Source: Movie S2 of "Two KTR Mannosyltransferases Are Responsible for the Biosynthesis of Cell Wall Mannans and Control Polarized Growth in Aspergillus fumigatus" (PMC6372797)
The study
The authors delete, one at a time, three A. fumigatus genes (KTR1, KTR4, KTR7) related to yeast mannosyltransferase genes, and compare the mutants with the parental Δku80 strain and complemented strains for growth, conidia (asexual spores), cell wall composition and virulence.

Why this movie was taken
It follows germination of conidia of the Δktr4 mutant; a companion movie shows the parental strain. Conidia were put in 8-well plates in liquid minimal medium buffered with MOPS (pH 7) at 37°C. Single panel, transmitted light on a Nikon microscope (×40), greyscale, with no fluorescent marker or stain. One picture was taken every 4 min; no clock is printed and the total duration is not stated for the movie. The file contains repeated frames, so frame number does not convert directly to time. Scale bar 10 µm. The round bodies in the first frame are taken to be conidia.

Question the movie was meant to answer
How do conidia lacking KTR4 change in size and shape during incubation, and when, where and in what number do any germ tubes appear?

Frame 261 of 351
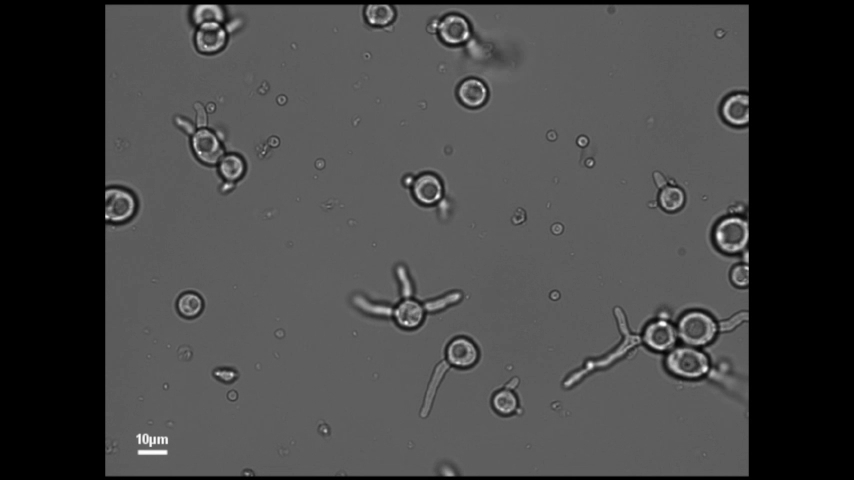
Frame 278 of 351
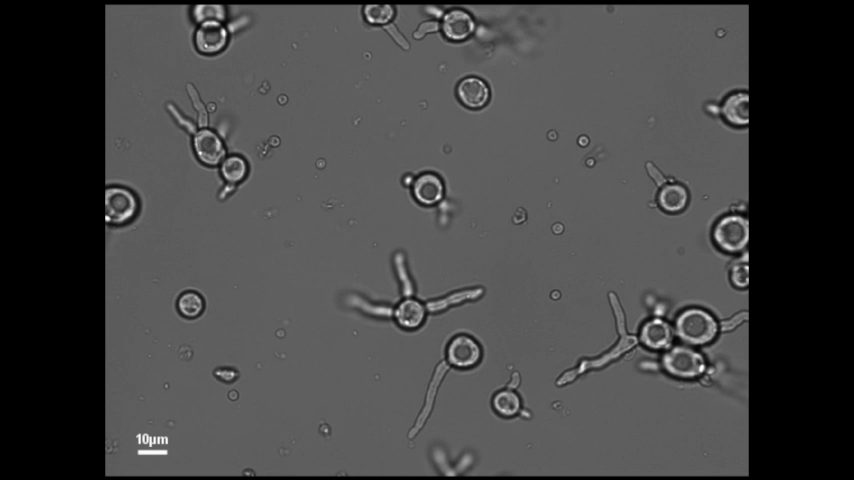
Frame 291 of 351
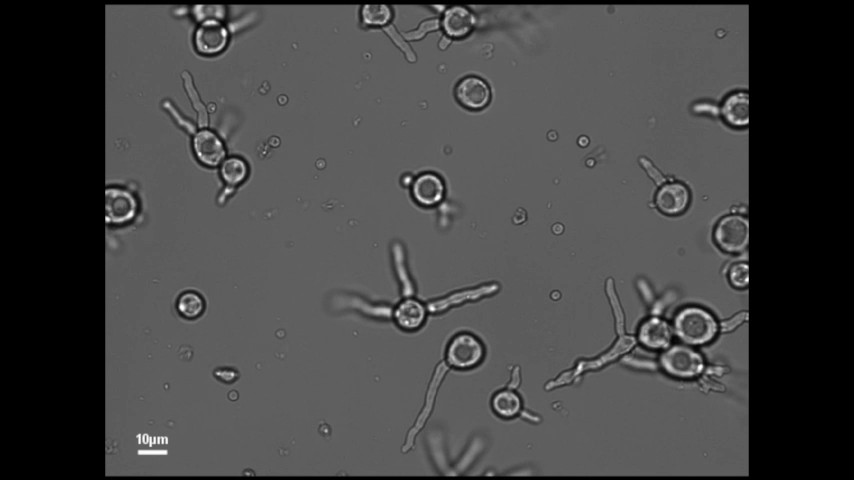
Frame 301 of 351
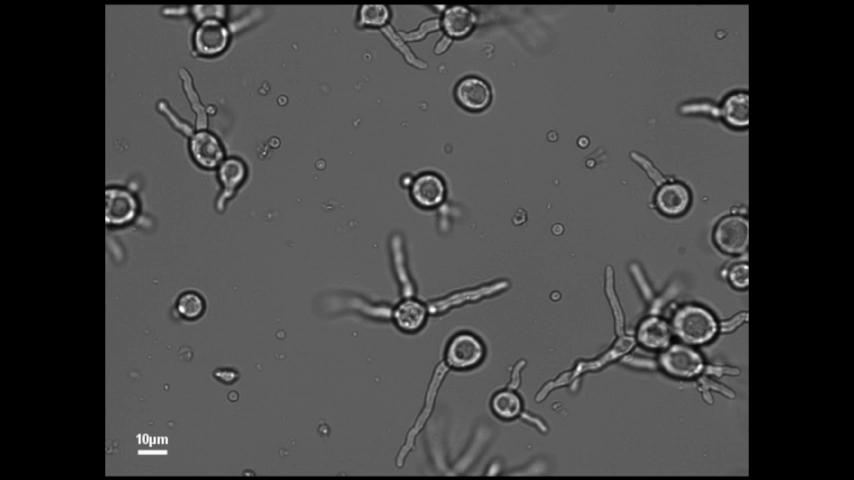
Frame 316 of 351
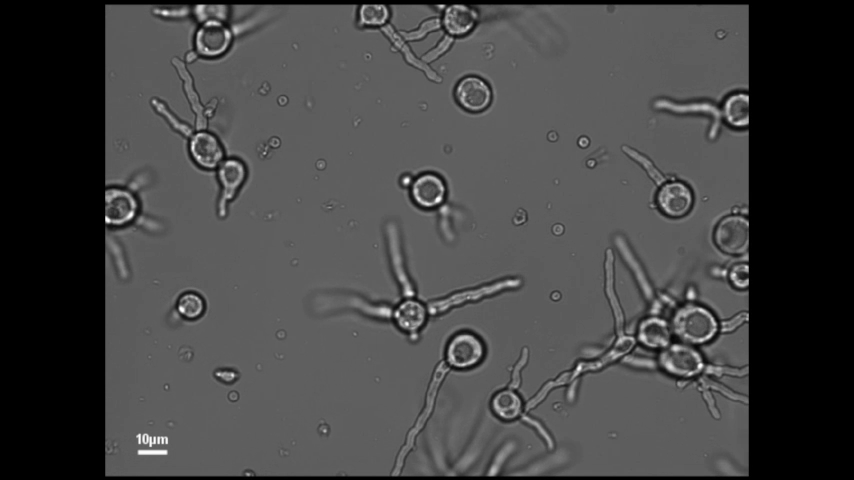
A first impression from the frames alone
A giant unpolarised conidium loses contrast abruptly, probably lysis. The cell has a thick, high-contrast rim at 281 and is pale by 291; the notes place the change at 285-286, within one picture step. Neighbours keep their contrast and the cell neither recovers nor grows through 351. Loss of contents after failure of an overstretched wall or membrane fits best (inference). It is the one large cell that never made a clear tube, so prolonged swelling without a tip outlet may be risky. This is one cell, partly cut by the field edge.

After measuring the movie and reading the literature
One overgrown mutant spore abruptly loses its contents
One of 20 swollen spores of a fungal cell-wall mutant abruptly lost its optical contrast between two pictures nominally 4 minutes apart and never recovered, probably because it burst or became leaky, and a faint shadow beside it suggests, without proving, that it had just begun to sprout.

The main limits come first. No viability dye, z-stack or second mutant movie exists, so lysis, the nature of the shadow and the cause cannot be tested here.

Spores of the Δktr4 mutant, which lack cell-wall galactomannan, swell far more than normal before germinating. Of 20 swollen cells counted by eye at frame 285, one, cut by the right edge, went pale by the next picture; the other 19 still looked contrasted near the end. The cell had grown from a rim radius of 5 px to 20 px, about 14 µm across, close to the published mutant mean of about 13 µm. Its internal contrast fell 41% in one nominal 4 min step. Its other steps never fell more than 9%. Seventeen control sites changed by at most 10% in that step, and a static particle by 3% (which replaces misplaced controls). The rim and inner ring weakened together and the outline became slightly faceted. Contrast kept falling. Focus drift or a video fault does not explain this; sudden loss of contents or of membrane integrity does.

Some measurements are less clear-cut. The 2.5% shrinkage was later regained, and the drop in internal motion largely follows the drop in contrast. Wall rupture is therefore not established over leakiness.

The first reader described a cell that never made a tube. Contrast-stretched images show a faint left-side shadow appearing near frame 275, growing to 285, stepping back at 286 and then staying flat. A neighbour with a known out-of-plane tube shows a similar bright spot and smear, whose dark area also grew. So a germ tube may have begun about 24 minutes before failure. This is only slightly more likely than not: the shadow never came into focus, and the known tube's dark area also levelled off while it lived. The radius had nearly plateaued before failure, and another large tubeless spore stayed active, so overstretching without an outlet is not supported.

No event was seen among about 9 parental cells in sampled frames, but 1 of 20 against 0 of 9 shows no difference between strains.

The paper does not report the event in its text or in Figs 4, 5, S2 and S3. It reports permeable, short-lived resting spores and no osmotic rescue of growth or conidiation. Lysis of swelling or germinating spores is known in A. nidulans pkcA mutants, and the same gene pair's mutants have balloon-like hyphae. What remains is a single timed example of a known kind.

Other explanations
1. Focus change or movement in z (about 0.06). Against: 17 control sites, the neighbour and the static particle did not fade, and the centre moved about 0.6 px. For: a parental cell at 273-276 lost contrast when it moved, though it shifted and its tubes kept growing.
2. Loss of membrane integrity without wall rupture: part of the 0.85; bright field cannot separate it from bursting. The visible wall outline survives and later regains its radius, which fits this at least as well as rupture.
3. Shadow is leaking material or another out-of-plane object, not a tube (about 0.45). For: faint, starts before the event, never focused. Against: directional growth, then stable for at least 8 pictures.
4. Encoding or splice artefact (<0.02): repeats are regular and only this cell and the overlapping fringe of its lower neighbour changed strongly.
5. Overstretching of an unpolarised cell, the first reader's cause (about 0.2, untested). Against: radius had nearly plateaued (19.7 at 261, 20.2 at 285), and a second large tubeless cell at (474,92) stayed contrasted to 351.
6. Phototoxicity or a chance sick cell (about 0.3 as cause): cannot be excluded with 1 of 20 cells in one field.

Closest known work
Nearest: PMC3509046 (opened at passages): A. nidulans pkcA-ts conidia swell and some lyse, most swell extensively without tubes under sorbitol, and pkcA-null germ tubes frequently lyse. Same: lysis of swelling or germinating conidia in a wall-integrity mutant. Differs: gene, species, heat stress, no single-cell timing in the passages read.
PMC6240093 (opened at passages): mutants of the same gene pair (cmsA/cmsB) have balloon-like hyphae, with a suggestion that the weakened wall may not withstand osmotic pressure. Differs: 3-day hyphae, no lysis event in the passages read.
PMC13317216 (opened at passages): ΔarvA hyper-swollen, multi-tube conidia; no lysis in the passages returned.
PMC8262895 (opened at passages): Congo red swollen conidia without tubes; no lysis in the passages returned.
PMC13321839 and PMC11069582 (abstracts only): drug-induced hyphal tip lysis in A. fumigatus.
Left as new: only one timed example, in one Δktr4 cell, of probable lysis during germination.

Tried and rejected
Field-wide focus or illumination change: rejected with corrected controls; two a check control spots were misplaced on background and are withdrawn. Repeated or spliced frames: rejected. Window scan for lasting contrast loss: non-specific, target only fifth, not used. Windowed step scan: target first in Movie S2 (8.9 times local median), but another site in S2 scored 7.7 and Movie S1 reached 10.4, so step size alone does not diagnose lysis; only some hits were viewed. Halved internal motion as a sign of death: weakened, since motion divided by contrast did not fall lastingly and motion rose late. Shadow arrest as proof of tube arrest: weakened, since a known living tube's dark area also levelled off in a fixed box; the 'reach' measure of that control was noisy (30 to 75 px without trend) and is not used.

